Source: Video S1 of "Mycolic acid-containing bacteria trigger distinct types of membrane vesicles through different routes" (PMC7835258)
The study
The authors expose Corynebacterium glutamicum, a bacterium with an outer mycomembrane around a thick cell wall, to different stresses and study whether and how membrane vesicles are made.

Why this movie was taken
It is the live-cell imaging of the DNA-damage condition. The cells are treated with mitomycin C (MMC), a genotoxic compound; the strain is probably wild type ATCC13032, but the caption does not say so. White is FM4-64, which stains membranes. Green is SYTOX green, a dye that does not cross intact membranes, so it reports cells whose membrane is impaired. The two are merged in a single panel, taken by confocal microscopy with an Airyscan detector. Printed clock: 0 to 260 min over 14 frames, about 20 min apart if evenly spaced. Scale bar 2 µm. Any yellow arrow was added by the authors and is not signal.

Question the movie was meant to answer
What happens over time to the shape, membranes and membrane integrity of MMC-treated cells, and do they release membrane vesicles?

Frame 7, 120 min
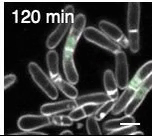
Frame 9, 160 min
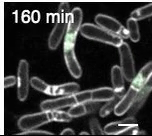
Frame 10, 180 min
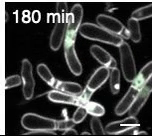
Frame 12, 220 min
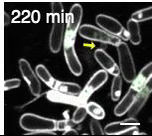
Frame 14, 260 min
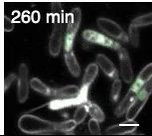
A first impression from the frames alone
A thin, long-lived membrane thread emerges near the pole opposite the rupture. Seen: a faint FM4-64 line several micrometres long first appears in the same frame as the breakage, remains beside the moving pole for 80 min, changes angle and is still present at 260 min. It is far thinner than the knobbed stalk of the neighbouring cell and shows no SYTOX. Inference: it may be a membrane tubule drawn out as the arm swung while its end stuck to the substrate or a neighbour, or pushed through a polar defect by a pressure change. It suggests a second release route besides round vesicles, perhaps involving the outer mycomembrane alone.

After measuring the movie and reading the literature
One bursting bacterium gains a long membrane thread
In one of five dying bacteria in this movie, the only one that visibly snaps, a membrane-stained thread more than 3 micrometres long appears at its far end and stays for at least 80 minutes, resembling tubes that other bacteria push out as they die.

The limits come first. The thread is seen at one of five dying cells in this movie, and at the only cell that visibly breaks; the four other dying cells show none. No second mitomycin movie, untreated control, electron microscopy or fast imaging was available, so its cause is untested.

Under mitomycin C one long cell snaps between 160 and 180 min. SYTOX first enters it in that interval, and a thin membrane-stained line appears at the far pole of one arm. The line is real: it stands above background in five frames, and the paths it takes in frames 10-13 are empty in frames 7-9. It is as narrow as one envelope line, so its width is unresolved, and it reaches 3.2-3.7 µm from the pole.

It goes with the broken cell. From 240 to 260 min the arm's pole drops 9 pixels, the cell above shifts one or two, and the thread's line drops about 11. This is a single event.

Two parts of the first reading fail. The pole is almost still until the last step; the largest bend comes as a neighbour swings onto the thread. And absence of SYTOX is not shown, because the lysed, white-saturated arm also scores almost no green.

Towing explains the length poorly: the pole's net shift is about 1-1.5 µm, while the thread runs about 2 µm beyond its old position, and no tether is visible at 160 min. A larger unseen swing, or a tether too dim to see, remains possible. That only the snapping cell has a thread favours a mechanical origin, whether extrusion, tether or peeled strip.

The paper's Figure 2A crops the thread away. Its other data come near: tube-like purified mitomycin vesicles, a presumed cell wall fragment in Figure 2C, and about half of mitomycin vesicle events at poles in Supplemental Figure 9.

The nearest known work I opened shows Bacillus subtilis nanotubes forming within seconds from dying cells, 75% polar in one assay but not polar after ampicillin. What is left as new is one example in a mycomembrane species; my searches found no other, within openly licensed abstracts.

My reading for this one cell is a death-associated membrane tube, about 50%, with a peeled envelope strip next. A second release route is unsupported, since nothing is seen leaving the thread, and FM4-64 cannot name the membrane layer. Second-scale imaging with layer-specific labels, in wild type and the NCgl1682 endolysin mutant, would decide.

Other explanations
1. Strip of wall with mycomembrane peeled off at the break (about 0.22). For: Fig 2C marks a thin curved strip beside MMC cells, 'presumably a cell wall fragment'; text speaks of liberated mycomembrane; the thread comes only with the 1 cell that mechanically breaks. Against: the Fig 2C strip is a loop of about 0.5 µm (by eye), and the thread is at the pole far from the break.

2. Tether drawn out as the arm swung (about 0.17). For: the arm and left-cell poles touched in f8; the thread tip ends near the f9 left-cell pole; only the swinging cell has a thread. Against: nothing is seen in the gap in f9 (10-17 grey), though a tether as dim as f13's distal part (13-22) might not show clearly; the pole's net shift is about 1-1.5 µm, and the thread runs about 2 µm past its old position (inferred).

3. Debris fibre or released DNA/phage material stuck to the pole (about 0.09). For: other debris appears in f10. Against: moves with the arm in 1 event only; colour cannot test DNA.

4. Thread of the curved upper cell (about 0.02): against, f14 motion.

5. Imaging or compression artefact (below 0.01): five frames, changing geometry.

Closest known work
Nearest opened: PMC7532143 (passages; 'Bacterial nanotubes as a manifestation of cell death'). Same: a membrane-dye thread appears suddenly, mostly polar, on dying cells under stress; it cites nanotube-like structures in D. radiodurans under MMC. Differs: B. subtilis, B. megaterium, D. radiodurans, E. coli; 10 s imaging; many cells. LEFT AS NEW: one live example in a species with a mycomembrane, lasting at least 80 min.

PMC7835258 (source, opened). Same: tube-like purified MMC vesicles; about half of MMC events polar. Differs: no live long thread.

PMC10269601 (opened in passages). Same organism, mycomembrane vesicles; no threads or MMC in passages read.

PMC4834629 (abstract only). Explosive lysis; fragments round into vesicles.

PMC12153307 (abstract only). Francisella outer-membrane tubes, a different Gram-negative response.

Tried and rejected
Search for a second thread at other dying cells: none found (0 of 4). The automatic line detector found the thread in f10, 13 and 14 but missed it in f11-12, where it touches cells, so its blanks elsewhere are weak; two of the green blobs in a check (f12, f13) are the authors' arrows, not cells. Template tracking failed for the curved cell (NCC 0.37) and was poor for the left cell (0.54); raw wall positions were used for the curved cell. 'No SYTOX' dropped as untestable. f14 tip tracing rejected (merges with a cell). Intensity not used to tell tube from strip (saturation; f14 defocused). First scale-bar printout mislabelled rows by 120; length unaffected. Searches for Corynebacterium or mycobacterial nanotubes and V-snapping gave no closer case.

